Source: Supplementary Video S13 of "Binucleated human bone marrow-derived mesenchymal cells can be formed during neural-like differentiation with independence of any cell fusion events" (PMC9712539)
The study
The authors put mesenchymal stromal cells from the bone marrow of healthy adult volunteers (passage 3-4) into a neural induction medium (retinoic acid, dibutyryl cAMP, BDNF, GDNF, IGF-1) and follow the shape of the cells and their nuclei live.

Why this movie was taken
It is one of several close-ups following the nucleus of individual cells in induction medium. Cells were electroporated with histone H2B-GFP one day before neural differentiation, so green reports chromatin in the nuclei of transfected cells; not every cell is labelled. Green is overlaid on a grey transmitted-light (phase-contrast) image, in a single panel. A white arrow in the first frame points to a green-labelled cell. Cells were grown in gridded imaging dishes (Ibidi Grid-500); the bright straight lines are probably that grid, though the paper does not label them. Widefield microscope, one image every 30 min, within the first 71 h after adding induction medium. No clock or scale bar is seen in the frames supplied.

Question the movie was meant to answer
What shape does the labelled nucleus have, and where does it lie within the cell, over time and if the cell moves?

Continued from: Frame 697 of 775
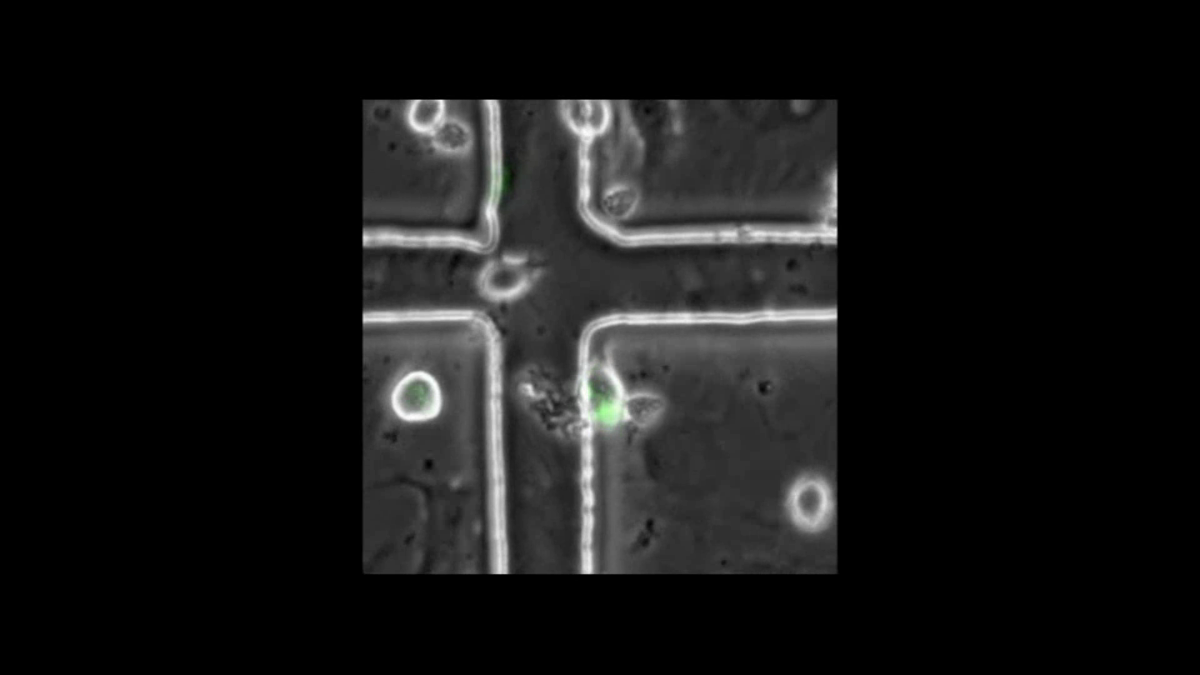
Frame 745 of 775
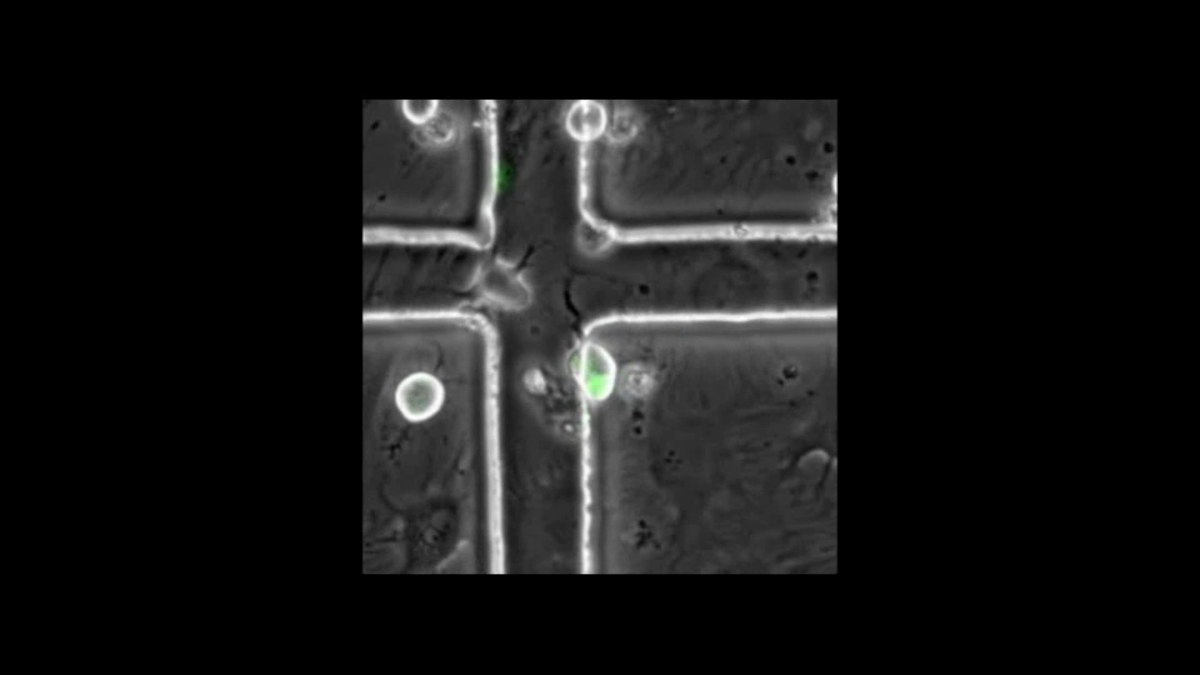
The arrowed cell reverses course and extends a process, with most of its chromatin at the rear. For about the first half of roughly three hours, the large lobe stays in the lower pole and the smaller one on the upper left. The cell then moves up to the grid corner, covering about half its own length within one 30-min interval, and a dark, branched process appears in the lane beyond, lengthening as the body draws onto the line and rounds. It was probably built by actin protrusion and new adhesion; because body and process advance together, which one pulls first is not resolved. The large lobe stays low, so it now trails; its polar position does not depend on direction of travel. Faint chromatin patches between the lobes favour continuity without proving it. The granular body separates and stays behind, so it was not part of this cell.

The lane cell sprouts several thin processes, then flattens into a broader body with fewer, while the oval cell at lower right loses its halo, probably by spreading. The left-hand sphere stays round, and the second labelled nucleus smooth.

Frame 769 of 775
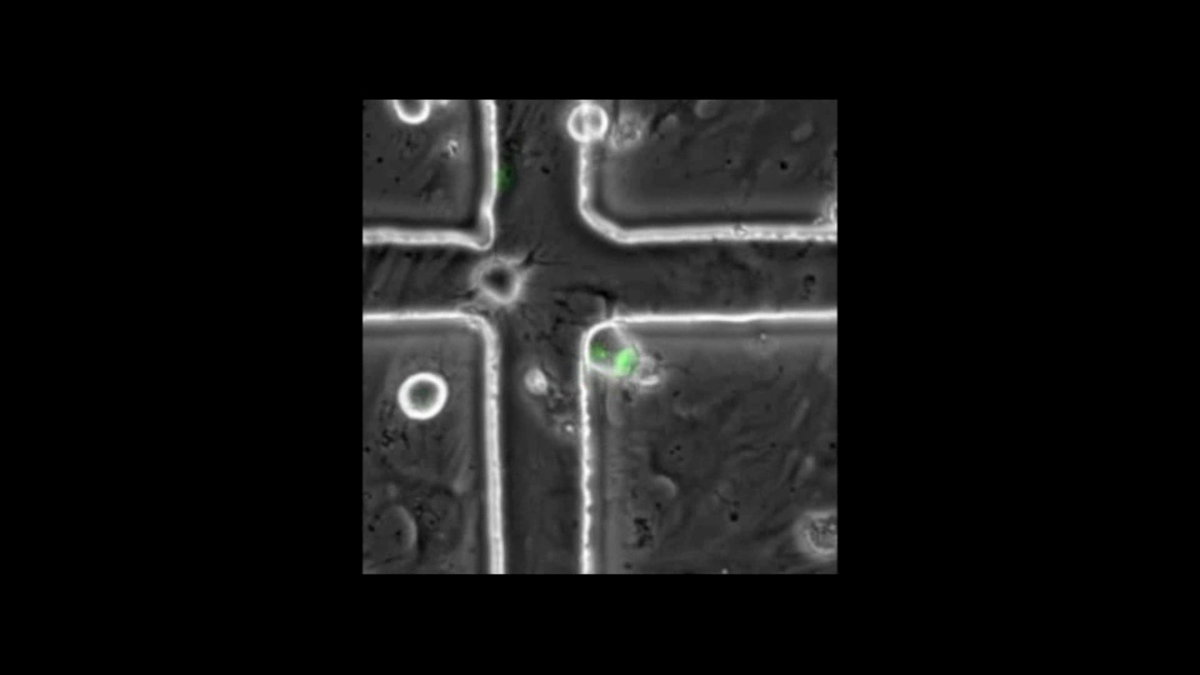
The arrowed cell replaces its process while most of its chromatin stays at the rear. Within about half an hour, it withdraws the dark branched process and its body slips off the line into the field. A short hooked process then emerges across the other arm of the grid corner, and over the rest of roughly 1.5 hours it spreads into several fine branches in the lane as the body draws up against the corner. This order, protrusion before body movement, fits actin-driven outgrowth with new adhesion and then contraction.

The large chromatin lobe first juts from the lower pole, then swings anticlockwise to the lower right, while the dimmer lobe stays in the body. Pivoting or nuclear travel inside the cell could explain the swing. The lobes nearly touch midway, then separate, so continuity remains unproven.

The lane cell rounds into a small haloed body but keeps radiating fine processes. A granular rounded body that had lodged at the upper right corner is gone by the next image; it was probably a drifting, detached cell. The second labelled nucleus stays smooth.

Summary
Stromal cells keep a flat shape and an ovoid nucleus by balancing actomyosin tension, adhesion and nuclear stiffness. Here that balance shifts, probably helped by the cAMP analogue. Each image lasts eight frames, so at one image per 30 min the movie spans about 48 h, counted here from its first frame. At 0 h the layer is spread and the arrowed nucleus is a compact ovoid. Between about 5 and 7.5 h many cells lose adhesion and round up, and the arrowed cell becomes a small tethered body. From about 7.5 to 17.5 h its nucleus becomes a cap, crescent, two lobes or a knob as it travels around the cell, probably squeezed by cortical contraction and cytoplasmic flow. From about 26 to 34 h the cell creeps down the grid line, with one slip back, its chromatin in a large polar lobe and a smaller one, and by about 40 h it has crossed the line. From about 45 h it returns to the corner, extending, replacing and branching processes. Neighbours round, re-spread, detach or probably die on separate schedules. Neuron-like shape alone does not establish neural fate.

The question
The labelled nucleus changes from a compact, notched ovoid (frame 1) to a highly variable shape: half-moon, lobe, crescent, band, and unequal lobes joined by a thin strand (frames 105–281, 425). Once the cell retracts, most chromatin lies off-centre against a border or in one pole. It changes sides while a fibre above the cell keeps its place in many images (frames 121–185, 233–337), which favours movement within the cell, with whole-cell turning possible where that tether is out of sight (193–225). When the cell travels, the large lobe leads the creep down the line (frames 417–505, about one body length in 5.5 h), but trails when the cell crosses the line (625–641) and when it moves back up to the corner (721–769).

The movie answers partly: shape and eccentric position are clear after retraction. Position before it is not, because the spread cell's outline is hidden, and continuity between late lobes is unproven (545, 769), although regathering (377, 585) favours one nucleus.

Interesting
1. Lobing accompanies rounding. The second labelled nucleus, in a cell never visibly rounded, stays smooth throughout, though the grid line hides about half of it. In Supplementary Video S15, a finger-shaped nucleus in a rounded cell becomes a smooth ellipse again after that cell re-flattens. Lost spreading, rather than the medium alone, may permit deformation. Confidence is moderate, from few cells. Test: round cells in control medium on small adhesive patterns, and inhibit myosin II with blebbistatin in induction medium.

2. Rounding and process growth are reversible. The lane cell repeatedly rounds, becomes multipolar and retracts (frames 281–769), unsynchronised with neighbours. This suggests fluctuating adhesion and protrusion rather than stepwise commitment. Confidence is high for reversibility and low for meaning. Test: withdraw the medium at different times, image actin and paxillin, then stain the tracked cells for neural markers.

3. The large lobe keeps to a pole, whatever the direction of travel. It leads the longest run, but not every movement, so the nucleus might be confined passively by the cortex rather than steered by migration. Confidence is low to moderate, from one cell. Test: faster confocal imaging of lamin, membrane and centrosome, with LINC disruption; a continuous lamin envelope would also rule out fragmentation, which matters because lobes in this cell type can lie in different planes (PMC10848534).

